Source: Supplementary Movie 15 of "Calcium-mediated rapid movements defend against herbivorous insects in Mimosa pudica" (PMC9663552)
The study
The authors made transgenic M. pudica expressing the calcium sensor GCaMP6f (brighter when cytosolic calcium rises), and recorded calcium and electrical signals together in stimulated leaves, with and without drugs that interfere with calcium.

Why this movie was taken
It is the chelator test, paired with an untreated control (Movie 13). The cut leaf took up 50 mM EGTA, which binds calcium, through its petiole for 3-5 h, then recovered in 1 mM KCl for at least 1 h. Left: GCaMP6f fluorescence in false colour (no colour key), leaf upside down under a stereomicroscope, one image per 200 ms. The central axis is the rachilla, bearing paired leaflets; two recording electrodes rest on it. A white arrow marks the wound, at the top. Right: traces against time after wounding, red for calcium (ΔF/F0, left axis), blue for surface potential (mV, right axis), apparently two of each for two positions. Printed clock 0.0 to 19.8 s; no scale bar visible.

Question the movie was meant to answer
After wounding, what happens to calcium, surface potential and the leaflets along the rachilla towards its base in an EGTA-treated leaf?

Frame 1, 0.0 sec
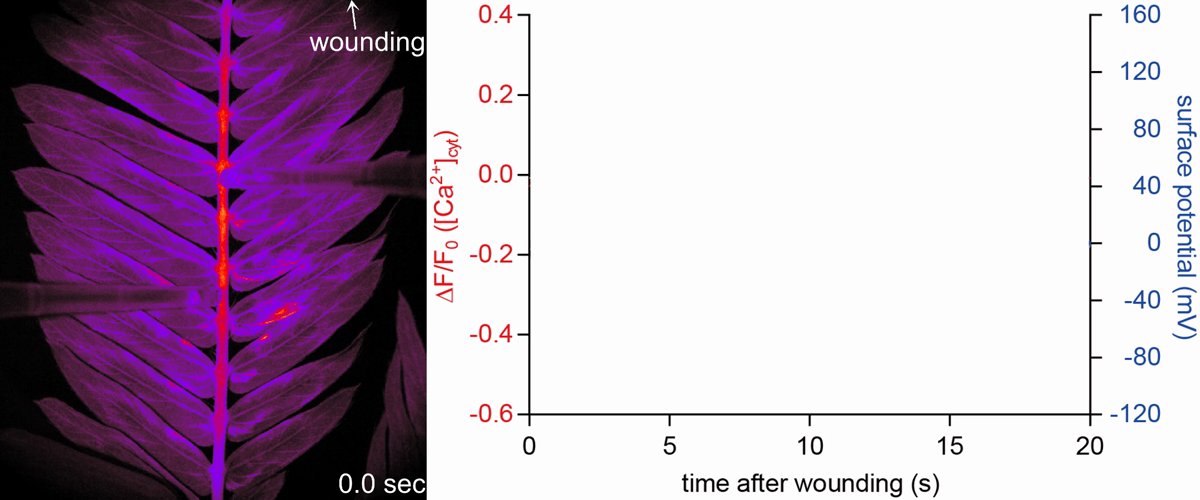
This Mimosa leaf is a signalling line with motors attached: the rachilla carries vascular tissue, and each leaflet joins it through a tiny pulvinus, the hinge that moves it. In untreated leaves, wounding is known to send a cytosolic calcium rise and an electrical change along the rachilla. When these reach a pulvinus, its motor cells are thought to lose ions, then water and turgor, and the leaflet folds within a few seconds.

EGTA crosses membranes poorly, so drawn in through the petiole it should mainly bind calcium in the cell walls and xylem, depriving the cells of the calcium they would otherwise let in. The experiment asks whether the signals and the folding survive that loss, and, with two electrodes along the rachilla, how far any signal travels toward the base.

At time zero the leaf is at rest: the paired leaflets are spread on both sides, so their pulvini are presumably still turgid, and no trace has begun. GCaMP6f is brightest along the rachilla, with a bright patch in one leaflet. The paired untreated leaf starts with a bright rachilla too, so that feature is not an effect of EGTA; it could reflect reporter abundance, tissue thickness or autofluorescence as easily as high calcium. Only a change from here will report a calcium response.

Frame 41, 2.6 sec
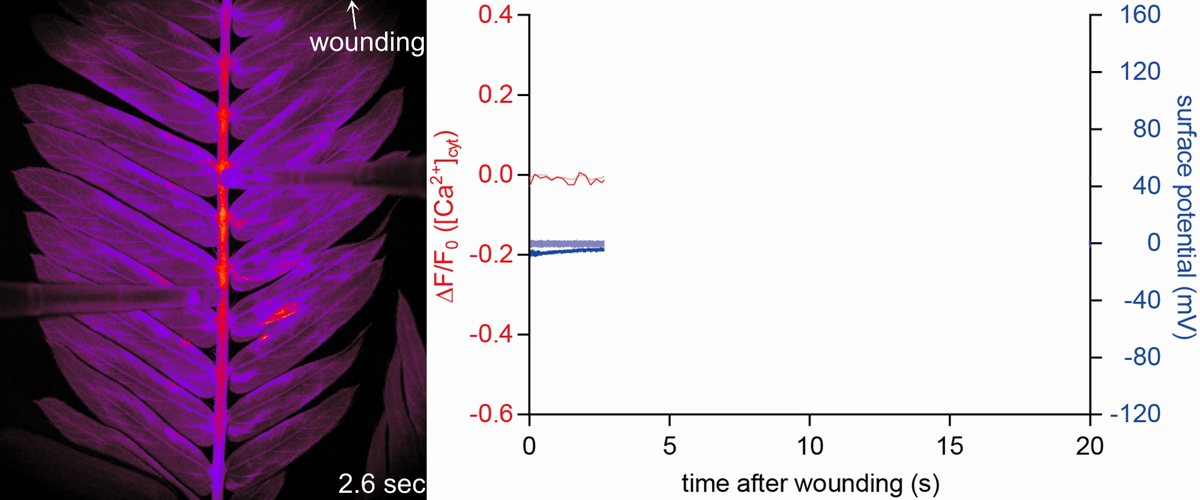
For 2.6 s after wounding, the rachilla and pulvini in view stay at rest. GCaMP6f reports no calcium rise at the measured positions: both ΔF/F0 traces only jitter within a few hundredths of zero. The leaflets remain spread, so no pulvinus here has visibly lost turgor.

One surface potential is flat near 0 mV, while the other creeps from about −8 to −5 mV. That smooth drift began with the recording and is far slower and smaller than the action-potential-like changes known in Mimosa, so it is probably electrode settling, though a slow change in the tissue cannot be excluded.

This silence does not yet show that EGTA has blocked anything. A signal started at the wound may still be on its way, or may have failed near its source. The bright rachilla and leaflet patch hold steady, so they are standing features rather than a passing calcium wave, whatever their cause.

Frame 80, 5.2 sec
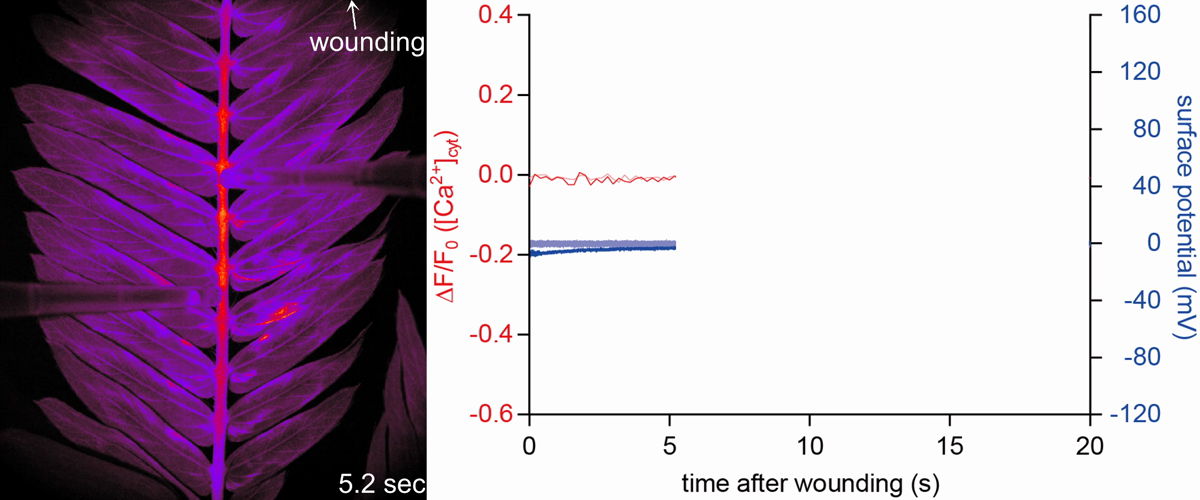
The rachilla stays electrically and chemically quiet, and every pulvinus in view keeps its leaflet spread, including the pairs nearest the wound, which a signal travelling toward the base should reach first. At both measured positions GCaMP6f still only jitters just below zero, with no upward trend, so cytosolic calcium is not detectably rising there.

The slow potential drift is levelling off, now near −3.5 mV, while the other trace stays flat. A decelerating rise, with no matching calcium change or leaflet movement, strengthens the case for electrode settling. Its direction fits too: in the untreated leaf the wound signal drives the surface potential steeply negative, not slowly upward.

Five seconds of silence says little yet about EGTA. In the paired untreated leaf, whose wounded leaflet is in view, the rachilla is just as quiet at this time: its calcium front first appears only at about 5.4 s. Here the wound is out of view, so a healthy signal could need longer still.

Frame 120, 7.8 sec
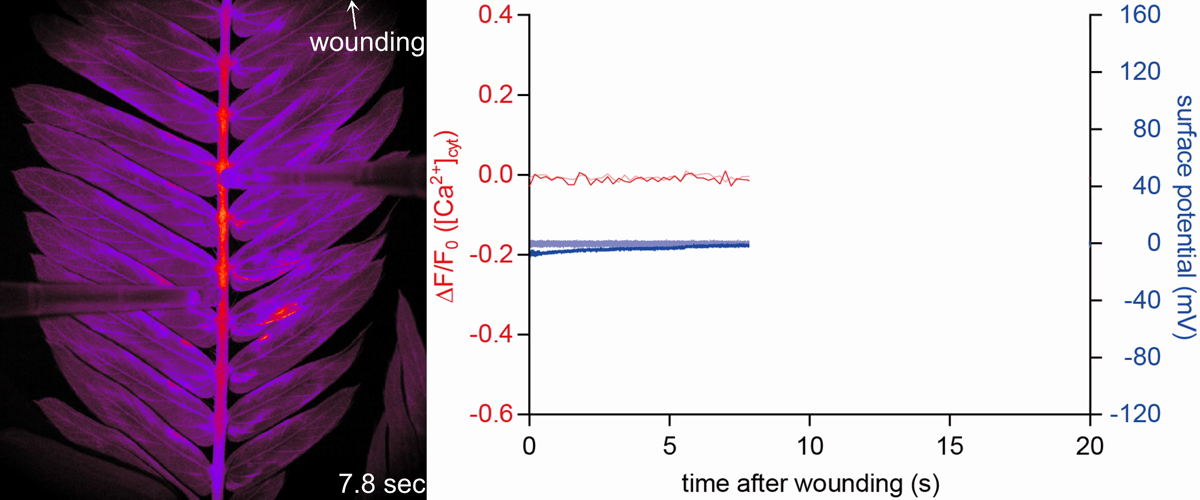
The rachilla still carries no detectable wound signal, and its pulvini hold every leaflet in view spread at 7.8 s. Both GCaMP6f traces stay within about 0.03 of zero. Both lift slightly near 5.6 s, and one flicks up and down near 7 s, but neither change lasts or spreads. The small fluctuations of the rachilla largely track those of the leaflet blades, as expected of noise shared by the whole image rather than a calcium wave.

The drifting potential has crept on to about −2 mV, with a small upward step of under 1 mV near 5.6 s. The step goes the wrong way for a wound signal and is tiny: by now the upper electrode of the paired untreated leaf has swung to about −68 mV, GCaMP6f has risen by about 0.3, and the leaflets are folding. Electrode settling remains the likelier reading here.

The contrast is suggestive, but the distances from wound to electrode may differ. Nor do spread leaflets alone locate the fault. In other work, tertiary pulvini treated with the related chelator EDTA lost their folding and regained it with calcium (PMC7284940), so EGTA may disable the motors as well as the signal. With calcium and potential quiet too, these motors have at least received no detectable signal. Whether they could fold if triggered is untested here.

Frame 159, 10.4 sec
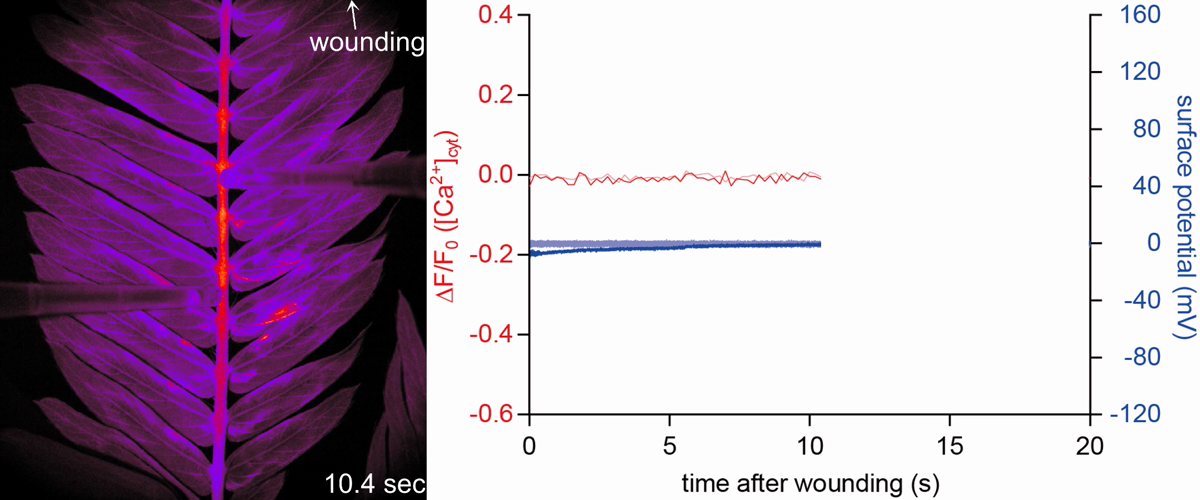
The rachilla remains unexcited past 10 s, and its pulvini keep the leaflets spread. Both GCaMP6f traces still jitter within about 0.03 of zero, and the drifting potential has almost flattened near −1 mV beside the steady one, as expected of an electrode finishing its settling.

The two silences support each other. A flat GCaMP6f trace alone could mean a sensor that cannot respond, but the electrodes do not depend on the sensor, and they too record no excitation. The sensor itself is not abolished by EGTA: in another EGTA-treated leaf of this study, GCaMP6f brightens along the vein of the wounded leaflet.

A late signal is still possible. Action potentials in Mimosa petioles run at about 2 cm per second (PMC10198565), and the paired untreated leaf had answered at both electrodes by about 8 s. But in a second untreated leaf, wounded out of view as here, the calcium front enters the view only at about 10 s and has not reached an electrode by 10.4 s. If the silence lasts, calcium-depleted cells either never started the signal or failed to relay it, somewhere upstream of the stretch we see.

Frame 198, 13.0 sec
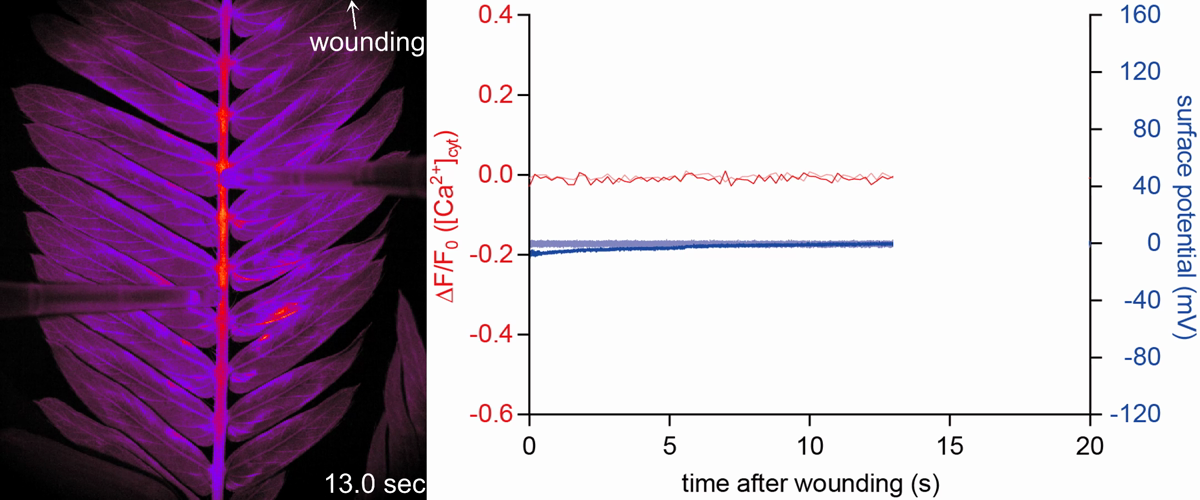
The rachilla stays unexcited through 13 s, and its pulvini still hold every leaflet in view spread. GCaMP6f only jitters just below zero at both positions, no brightening travels along the rachilla between them, and the two potentials now run together near 0 mV. The drift has ended without a spike, as expected if it was electrode settling. The silence has now outlasted the arrival times in two untreated leaves of this study, where both electrodes and both calcium traces had responded by about 8 s and 12.5 s. A lost signal is becoming likelier than a merely late one, though the wound distances may differ.

The spread leaflets also bear on general harm from EGTA. Holding a leaflet open takes turgor, so the motor cells are probably still retaining ions and water, which argues against grossly leaky membranes. It does not show that the cells are excitable: EGTA could have partly depolarised them before recording began, and a surface electrode, which reports changes rather than the resting voltage across the membrane, would miss that. So the silence fits a lack of calcium entry, but a loss of excitability by another route remains possible.

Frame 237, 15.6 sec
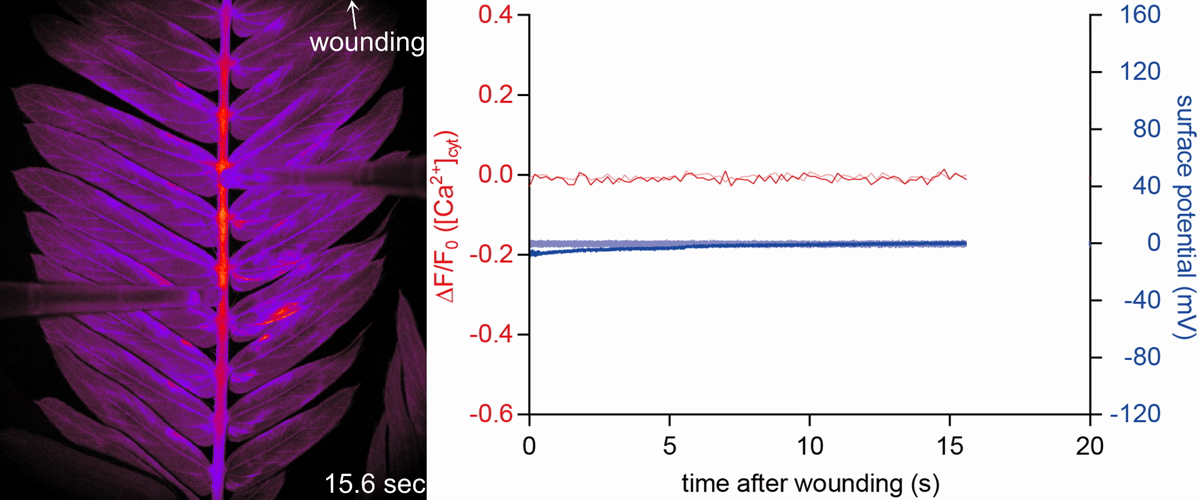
The rachilla remains unexcited through 15.6 s, and its pulvini still hold every leaflet in view spread. At one position GCaMP6f flicks up to just over 0.01 near 14.8 s and falls back within a few images. That is slightly taller than its earlier flicks, but about a twentieth of the 0.3 rise in the paired untreated leaf, and neither potential moves from near 0 mV, so it does not report a passing signal.

Wounded Mimosa is known to send a slower electrical wave as well as action potentials, probably driven by pressure changes or wound chemicals in the xylem. No such wave has reached either electrode, but it may not be due: after the first spike, a second, slower fall had reached both electrodes of the paired untreated leaf by now, yet neither in the second untreated leaf, wounded out of view. So a xylem-borne cue may not have arrived, or may have failed to excite the cells beside it, as calcium-poor walls would explain.

The joint silence cannot show whether calcium entry normally precedes the voltage change or follows it. In the untreated leaves the surface potential begins to fall a few tenths of a second before GCaMP6f rises, but an electrode also senses approaching excitation and the sensor lags, so that order is not decisive. EGTA also releases protons as it binds calcium, so altered wall pH could contribute.

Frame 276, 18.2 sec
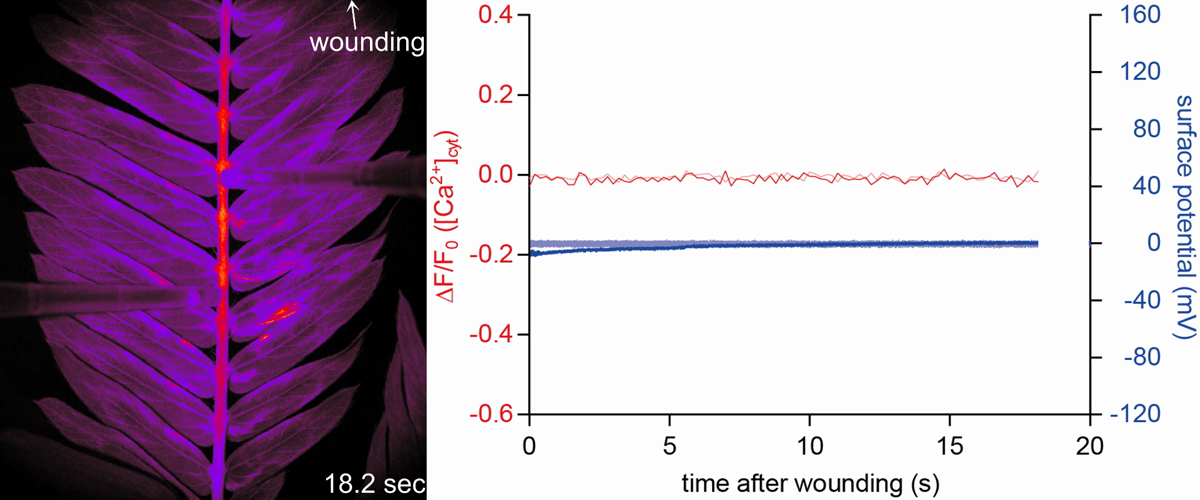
The rachilla still relays nothing at 18.2 s, and its pulvini keep every leaflet in view spread. GCaMP6f dips to about −0.03 at one position near 17.4 s and ticks up to about 0.01 at the other in the last image. Both are within the earlier jitter, and the potentials stay together near 0 mV.

EGTA should stay mostly outside the cells, so their internal stores probably still hold calcium; Mimosa motor cells have a special one, the tannin vacuole (PMC7284940). If so, these stores did not produce a detectable rise in this rachilla by themselves, which fits a model where entry from the wall must come first and any internal release only amplifies it. But EGTA need not silence the wound itself: in another EGTA-treated leaf of this study, GCaMP6f brightens slowly along the vein of the wounded leaflet while the rachilla stays unchanged. Cells there still find some calcium, from stores or residual wall calcium, yet the rise does not become a travelling signal. Hours of chelation could also have drained the stores here, and this movie cannot tell these apart. The recovery in KCl supplied no calcium, so the walls probably remained depleted.

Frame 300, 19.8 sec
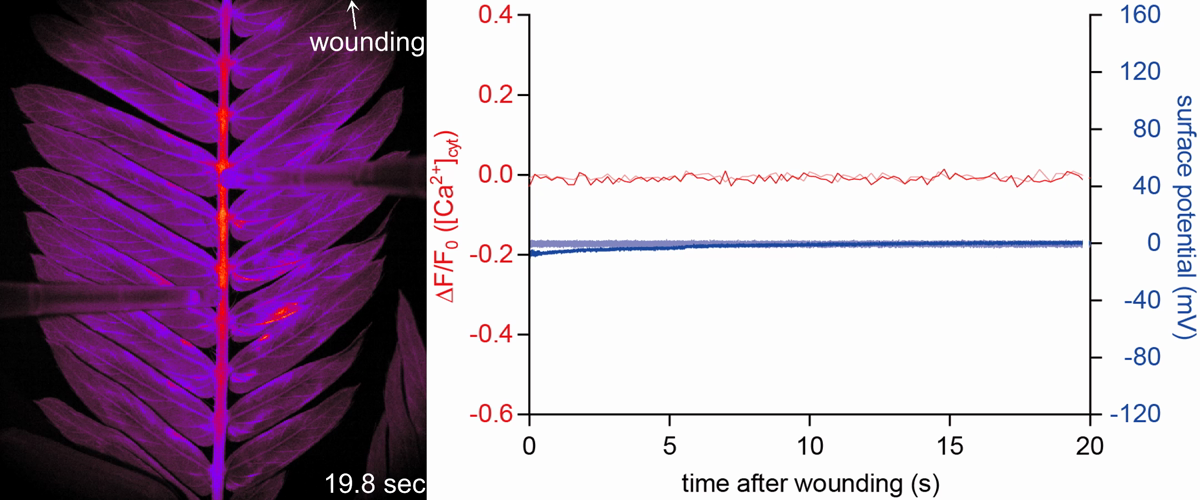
The wounded leaf ends the recording as it began: the rachilla relays no detectable signal toward its base, and the pulvini keep every leaflet in view spread. The tick up in GCaMP6f at 18.2 s fell back within a few images. A low swell near 19.2 to 19.5 s, almost together at both positions, is already receding, and both potentials stay near 0 mV.

Losing the voltage change along with the calcium rise has a plausible molecular basis. In other plant cells, calcium entering from the wall is thought to help open anion channels, whose outflow of chloride depolarises the membrane. Depolarisation then helps to excite neighbouring cells. In Mimosa petioles, action potentials shrink in calcium-free solution (PMC7284940). Calcium-starved walls would probably weaken or break this loop, leaving the pulvini with no trigger.

The untreated leaf paired with this one shows all three responses within 20 s: GCaMP6f rises by about 0.3, the surface potential swings by tens of millivolts, and the leaflets fold in turn toward the base. One quiet leaf fits the model without proving it. Restoring calcium should revive the responses if EGTA acted by chelation rather than by injury or acidification; for EDTA on leaflet pulvini, calcium did restore folding (PMC7284940).

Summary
A Mimosa leaf links wound sensing to movement. In untreated leaves, a cytosolic calcium rise and an electrical change travel along the rachilla to the pulvini, whose motor cells are thought to lose ions, water and turgor and so fold the leaflets. Here EGTA, drawn in through the petiole, should have bound calcium mainly in the walls and xylem.

From 0.0 to 19.8 s after wounding, the rachilla in view relayed no detectable signal. GCaMP6f ΔF/F0 stayed within about 0.03 of zero at both positions, and its small flicks, near 5.6, 7, 14.8 and 18 to 19.5 s, neither lasted nor spread. One surface potential stayed flat; the other crept from about −7 mV to near 0 by 13 s, with a step under 1 mV near 5.6 s but no spike, probably electrode settling. The pulvini kept every leaflet spread. In the paired untreated leaf, GCaMP6f rose by about 0.3, the potentials fell by tens of millivolts and the leaflets folded, the first electrode responding from about 6.3 s. Calcium-starved cells probably could not start or pass on travelling excitation, leaving the motors untriggered.

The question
After wounding, this EGTA-treated leaf showed no calcium rise, no action-potential-like voltage change and no folding along the visible rachilla. For this leaf, over 20 s, the movie answers clearly: the complete traces at 19.8 s show both silences, and the leaflets hold the same posture at 0.0, 5.2, 10.4, 15.6 and 19.8 s. The early silence is weak evidence, because untreated leaves were also quiet until about 5 s, or about 10 s when wounded out of view. The silence after about 13 s is the informative part.

It answers only partly why. The wound is out of view, so a local response could have been missed. In another EGTA-treated leaf of this study, calcium did rise slowly in the vein of the wounded leaflet, while the rachilla stayed unchanged, which favours failed relay over a wholly silent wound. A signal or slow wave later than 20 s is also untested; in one untreated leaf the slow wave reached the far electrode only after 25 s. Attributing the silence to chelation needs more replicates and a calcium-restoration test, because injury, acidification or lost excitability could look the same.

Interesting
1. The pulvini keep leaflets spread after hours of EGTA. Holding turgor may need little wall calcium, even if signalling needs much. Spreading is certain, the interpretation only moderately so. In other work, leaflet pulvini treated with EDTA lost folding and regained it with calcium (PMC7284940), so the motors here may be disabled too. Applying current or cold directly to a pulvinus, with and without restored calcium, would show whether its motor still works.

2. One leaflet holds a bright GCaMP6f patch throughout, unchanged to within 1%, and the rachilla is unevenly bright. Untreated leaves also have a bright rachilla, so that is not caused by EGTA. Both could be lastingly high calcium, the patch perhaps from old damage, or simply more reporter, thicker tissue or autofluorescence. I cannot choose between them. A ratiometric sensor and non-transgenic leaves would help.

3. One potential drifts up by about 7 mV over some 13 s, with no matching GCaMP6f change. Wound signals in the untreated leaves go negative, so electrode settling is likely. A second EGTA-treated leaf drifts up by about 3 mV, while two untreated leaves start flat, so a slow effect of the treatment is possible, with low confidence. Longer baselines before wounding, and sham-wounded EGTA leaves, would separate these.

